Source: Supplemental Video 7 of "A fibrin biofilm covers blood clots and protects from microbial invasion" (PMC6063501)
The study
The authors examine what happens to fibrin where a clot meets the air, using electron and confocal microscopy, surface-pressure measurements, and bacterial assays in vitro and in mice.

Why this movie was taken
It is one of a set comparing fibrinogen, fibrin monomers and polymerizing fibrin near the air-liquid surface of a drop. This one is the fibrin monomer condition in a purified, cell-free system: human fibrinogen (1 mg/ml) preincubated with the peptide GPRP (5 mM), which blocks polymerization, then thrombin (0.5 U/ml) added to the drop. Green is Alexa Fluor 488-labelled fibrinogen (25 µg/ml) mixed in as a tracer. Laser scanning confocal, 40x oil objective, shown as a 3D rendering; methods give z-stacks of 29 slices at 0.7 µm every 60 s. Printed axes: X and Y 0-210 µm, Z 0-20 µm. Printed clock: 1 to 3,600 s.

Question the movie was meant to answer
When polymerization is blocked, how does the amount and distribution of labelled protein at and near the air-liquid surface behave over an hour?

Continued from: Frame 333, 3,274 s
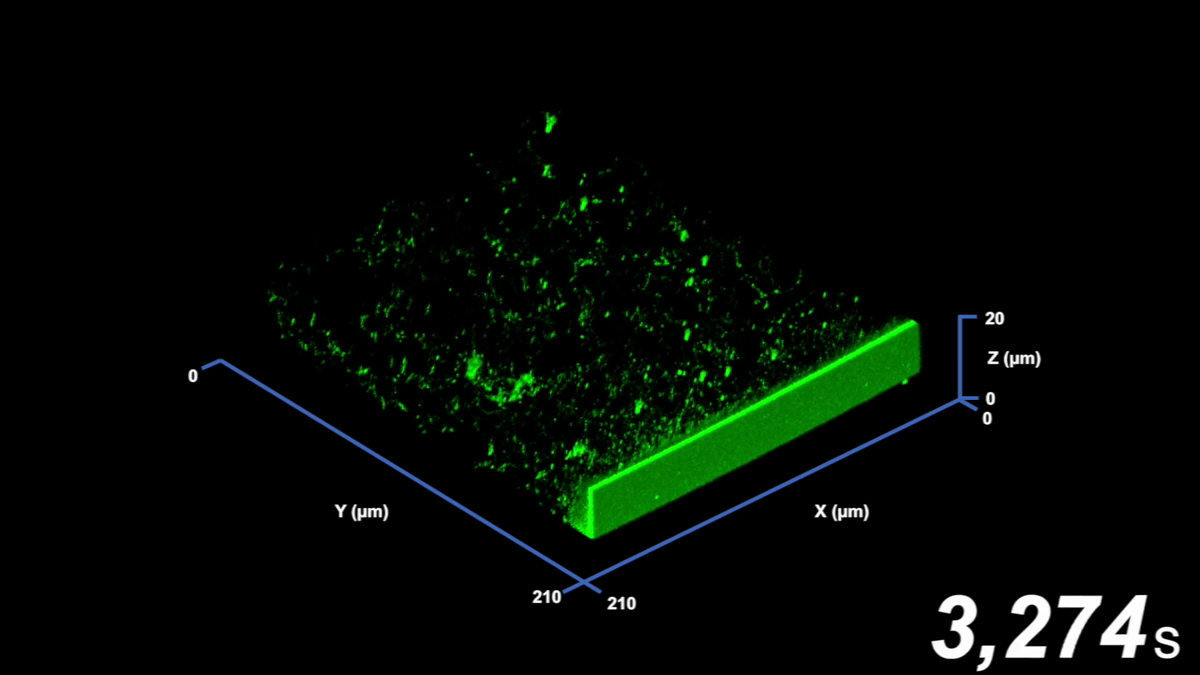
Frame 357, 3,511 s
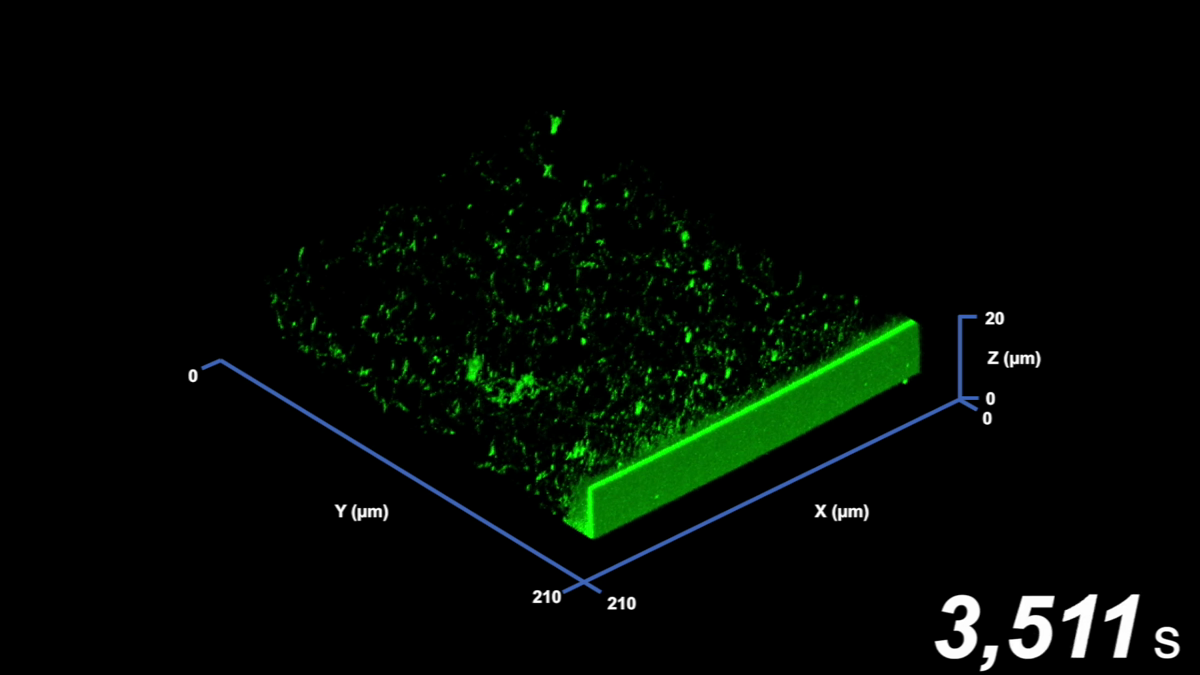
Close to an hour after thrombin, the blocked monomers still form no mesh or continuous film, so most protein stays as discrete deposits. Fine deposits cover modestly more area than at 3,274 s, mainly in the middle of the volume and along the X = 210 side, while others fade or change shape. Slow adsorption, clumping or settling could add them, and a slightly stronger signal could reveal existing ones. The curved strand toward X = 0 persists through two more stacks and becomes more continuous, so it is probably a real short fibril or an aligned row of clumps, and GPRP may not block every linkage.

The larger aggregates only creep. The one at the X = 0, Y = 0 corner moves roughly 3 µm toward the sheet, others about 1-3 µm, and the middle cluster hardly at all. These unequal shifts fit weak residual flow better than stage drift alone. A faint streak also appears near the X = 210, Y = 0 corner at about 3,440 s.

The sheet's face holds its brightness, while its upper edge and the haze behind it look fuller. Protein therefore accumulates, but nothing resolved here assembles into a film; a thin adsorbed monomer layer could still go undetected.

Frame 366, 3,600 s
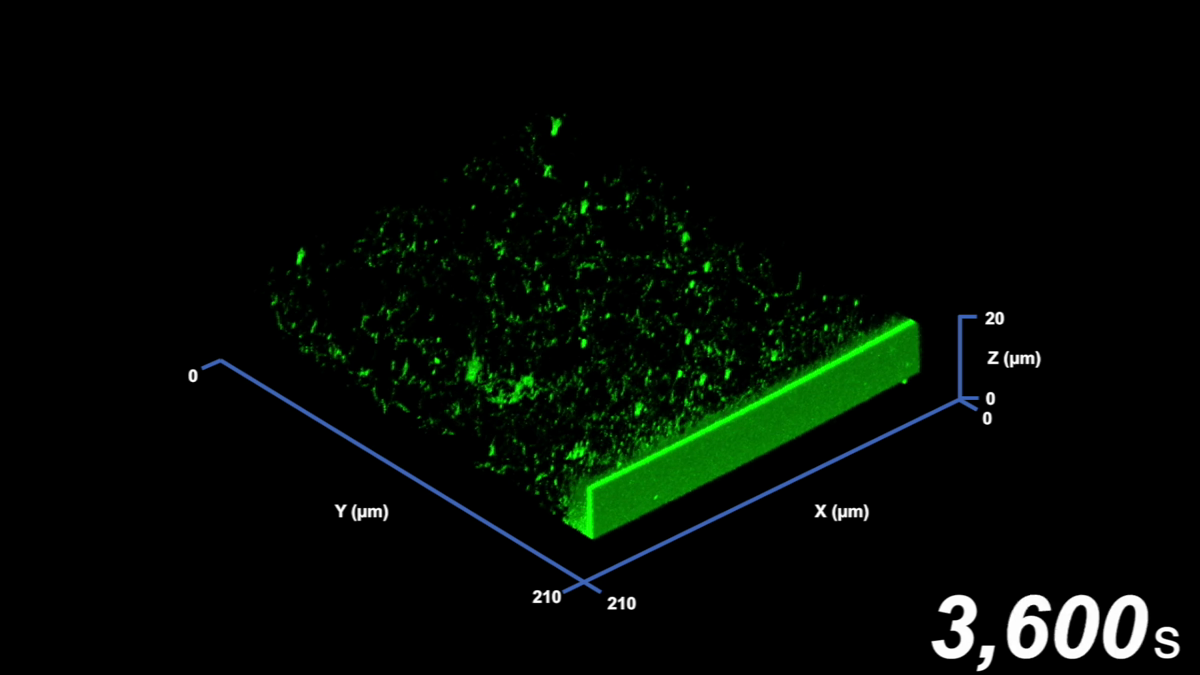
The blocked monomers end the hour without a mesh or continuous film. Only one new stack, at about 3,521 s, arrives in these last 89 s, and it mostly exchanges material between discrete deposits, with little net gain. The faint streak near the X = 210, Y = 0 corner becomes a compact, brighter aggregate at the same place, probably settling or moving more fully into the volume; one stack cannot show whether it stays. The larger aggregates and middle cluster barely move, and the Y = 210 sheet keeps its brightness.

The curved strand toward X = 0 is still there, in the same place as in earlier stacks and nearly continuous. It cannot be a drift trace, and may be a short fibril from linkage that escaped the block, but such strands are few and join no network.

Over the hour, then, labelled protein accumulates as scattered deposits and a few strands without assembling a visible film, as expected if film building needs knob-hole linkage. In the companion movie without GPRP, fine threads join into a dense mesh over the same hour. Monomer may still adsorb in an undetectably thin layer, the sheet remains ambiguous, and cleavage by thrombin is assumed rather than seen.

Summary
Thrombin should convert fibrinogen to monomers, whose knobs normally fit holes on neighbours to build protofibrils and fibres. GPRP fills those holes, so monomers should stay largely unlinked but can still adsorb or clump.

At 1 s the labelled protein shows only scattered aggregates. Through about 2,200 s the larger ones are repeatedly redistributed, probably by flow in the drop, and transient streaks (1,253 s) are best explained by movement during slice collection. Haze along Y = 210 sinks with its attached aggregates until about 840 s, then brightens in place as a sheet, continuous by 1,253 s and brightest at about 1,844 s. Later its face dims slightly while its upper edge and the haze behind it brighten to the end, so labelled signal deepens inward.

From about 1,840 s, fine deposits multiply, with jumps at 2,436 and about 2,770 s. Many persist, the middle cluster grows in place, and large aggregates slow to a creep. From about 2,940 s a few short curved strands hold their places. By 3,600 s deposits are widespread but mostly discrete, with no connected mesh or continuous film.

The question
Partly answered. With polymerization blocked, detectable labelled protein rises throughout the hour, first in the Y = 210 sheet (to 1,844 s), then as deposits whose number increases about sevenfold from 1,844 to 3,521 s. This agrees with accumulation of monomers near the surface, as the movie's title says. Its distribution stays patchy. In the companion movie without GPRP, fine threads join into a dense mesh over the same hour, so the block prevents network and film building, not accumulation. Fibrinogen without thrombin also develops a sheet but not this growing field of fine deposits, so the sheet needs no monomer, while the deposits probably depend on thrombin.

The movie does not settle how much protein lies at the air-liquid surface. That surface is not marked, the sheet coincides with a face of the imaged volume, a thin monomer layer could go undetected, and display limits or a signal change could mimic accumulation or a plateau.

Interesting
1. Fine deposits multiply and a few strands persist despite GPRP (2,770 to 3,600 s). Some linkage may escape: in other work a 600-fold excess of a related GPRP peptide delayed but did not abolish assembly, and adding a knob B mimic stopped it [PMC7186824]. Monomer clumping on a surface could also explain it. I am fairly sure the strands are fixed structures, but unsure they are fibrin fibrils. Adding a knob B mimic, varying GPRP and omitting thrombin would separate these.

2. Large aggregates move 10-20 µm per update before about 2,200 s, then creep by 2,762 s. Flow may weaken, the drop may thicken, or aggregates may settle, stick or be held by fine strands. I am moderately sure of the slowing, not its cause. Inert beads in humidified and open drops would test this, with bead diffusion reporting viscosity.

3. The sheet's face levels off by about 1,844 s and then dims while signal behind it grows. Its two halves stop at one level, so a display limit is more likely than adsorption reaching saturation. Raw intensities, a wider field, reflection from the air surface, a non-adsorbing dye and photobleaching recovery would distinguish adsorbed protein from labelled liquid.

